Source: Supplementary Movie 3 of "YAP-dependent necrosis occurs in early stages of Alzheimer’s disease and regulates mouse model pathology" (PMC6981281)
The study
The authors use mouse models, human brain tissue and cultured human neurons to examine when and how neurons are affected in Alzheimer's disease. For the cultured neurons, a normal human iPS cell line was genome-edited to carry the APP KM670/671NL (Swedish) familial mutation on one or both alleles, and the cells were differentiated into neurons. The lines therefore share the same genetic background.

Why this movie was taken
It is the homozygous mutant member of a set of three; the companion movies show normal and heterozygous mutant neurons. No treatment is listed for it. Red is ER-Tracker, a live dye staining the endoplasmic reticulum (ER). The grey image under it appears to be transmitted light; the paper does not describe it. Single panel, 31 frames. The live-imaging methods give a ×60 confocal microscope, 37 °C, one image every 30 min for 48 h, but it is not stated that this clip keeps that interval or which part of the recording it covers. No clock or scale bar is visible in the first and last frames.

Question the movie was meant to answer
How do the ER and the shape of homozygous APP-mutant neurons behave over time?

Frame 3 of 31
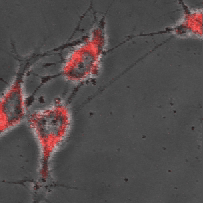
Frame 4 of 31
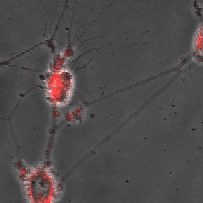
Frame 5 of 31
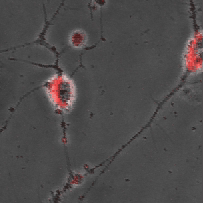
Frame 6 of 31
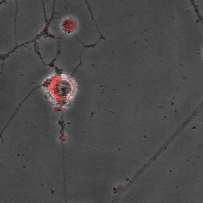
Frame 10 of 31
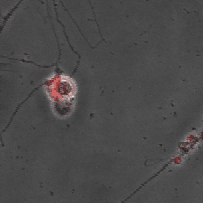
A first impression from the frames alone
The ER-poor dome starts at the base of a still-attached process, in the same step that ER-rich beads leave that base. In frame 6 ER-labelled beads sit at the base and along the proximal descending process. In frame 7 they are far down the process, the proximal part is a thin ER-poor thread, and a small ER-poor cap has appeared where the thread leaves the soma. The process detaches only between frames 8 and 9. Inference: evacuation of ER and cytoplasm under tension may leave a weak, poorly supported pole that then inflates. Alternatively, one local calcium or cytoskeletal failure could drive both. The order argues against recoil of a broken neurite as the starting event.

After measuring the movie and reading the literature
Bubble grows where a neuron loses a branch
In one dying mutant neuron a clear bubble swells beside the base of a thinned branch that is still attached, but the stained material had mostly left that spot before the beads on the branch moved, and in four other dying cells the bubble is 39-70 degrees away from the nearest visible branch.

The proposed cause is not supported. Pulling force, calcium and the state of the cell surface cannot be tested in these movies, and the full sequence was seen in 1 of 5 mutant cells scored.

Neurons carrying the Swedish APP mutation often die by swelling a clear balloon, called ER ballooning in the source paper. The first reader proposed that in Movie 3 the balloon starts at the base of a still-attached branch as ER-filled beads leave it, and that the emptied base gives way.

Much of the sequence is visible. Beads sit on the lower branch in frames 5 and 6; in frame 7 it is a bare thread. The thread is still attached in frame 8, when a small dome is present 15 degrees from its base, and gone in frame 9. Drift or repeated frames do not explain this. Recoil of a broken branch did not start the dome.

The fine order differs. ER signal at that pole, relative to the remaining ER, falls from 0.61 to 0.33 before any bead moves and to 0.18 as the beads disappear. Part of the raw fall is general dimming. Cell and nucleus round up in the first step. The frame 7 cap lies inside the old outline; bulging begins at frame 8, while the right edge stays still. Beads cannot be followed individually, and some may have come from outside the field.

Other cells do not repeat it. In Movies 2, 8, 9 and 18 the first clear dome lies 39-70 degrees from the nearest visible base (0 of 4 within 30 degrees). In Movie 9 two neighbouring branches faded first while a thick third persisted; in Movie 2 a branch broke up first; in Movies 8 and 18 a branch was still attached to one side. These angles also show that domes are not clearly far from branches, so a weak bias remains possible. The normal cell in Movie 1 shows no dome. Figure 8b, a homozygous cell, rounds before ballooning, and its balloon is on a side that earlier carried a branch; Figure 10g shows one near an earlier branch. These favour a site effect, but the paper does not discuss it in the passages read.

The best reading, inferred, is a cell-wide dying programme that rounds the cell, gathers ER and thins branches, followed by a balloon at a weak patch of surface that can be a branch base. Weak-cortex blebbing, neurite beading and tearing of thinned branches are known. What is left as new is one cell's ordering and a possible site bias, which needs faster imaging and counts of dome position against branch position in many cells.

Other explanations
Local weakening by evacuation under tension (reader's idea): about 0.12. For: a neighbour moved away leaving a thin thread, and the dome is at that pole (1 cell). Against: about 64% of the relative ER fall precedes bead movement; beads untrackable; no repeat in 4 movies. Tension untested.

One local calcium or cytoskeletal failure at the base causing thinning and dome: about 0.22. For: Movie 3; Movie 9's dome lies between two failing bases, though at 57 and 39 degrees it is no closer by angle than Movie 8 or 18; Fig. 8b still. Against: Movies 8 and 18, branch still attached to one side. Untested: no sensor.

Recoil of a broken branch as the start: about 0.03, because the dome is visible in frame 8 with the thread attached. Later growth may still involve it.

Focus or stain effect: about 0.08 for the ER-poor cap of frame 7 (rounding can move ER out of focus, and overall red dims at 5-6). It cannot explain the bulge, since the lower edge moves and the right edge does not.

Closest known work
Nearest: PMC6981281 (source, opened): same balloons. Left as new: only that in 1 cell the balloon began 15 degrees from a still-attached thinned branch, after ER clearance.
PMC5341362 (opened by keyword): TRIAD with ER enlargement in Huntington's disease; fixed tissue, no site or order.
PMC3758302 (opened by keyword): neurites bead through loss of bilayer/membrane-skeleton adhesion; says neurons do not usually form fluid-filled balloons. Same beading idea, no balloon at a base.
PMC5709380 (opened by keyword): a bleb needs a weak cortex patch above a critical size; same general mechanism, not neurons.
PMC9856751 (opened by keyword): weakened, thinned proximal dendrites tear under tissue movement in fly pruning; no soma dome.
PMC10329692 and PMC2668765 (abstracts only): neurite retraction with blebbing in stressed neuron-like cells; ER fission after glutamate.

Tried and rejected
Drift, saturation and repeated frames as causes: rejected. Bead tracking: failed. Automatic dome edge in Movie 9: too noisy, so onset was read by eye. Angle test: gave 39-70 degrees in all four other movies and so does not separate Movie 9 from Movies 2, 8 and 18; my earlier wording that these domes are 'away from' branches was too strong. My earlier 80% figure for early ER loss ignored overall dimming; corrected to about 64%. Not runnable: tension, calcium, cortex or membrane markers, faster imaging, a statistical bias test (too few cells). Literature searches found no balloon starting at a neurite base; weak evidence of absence.

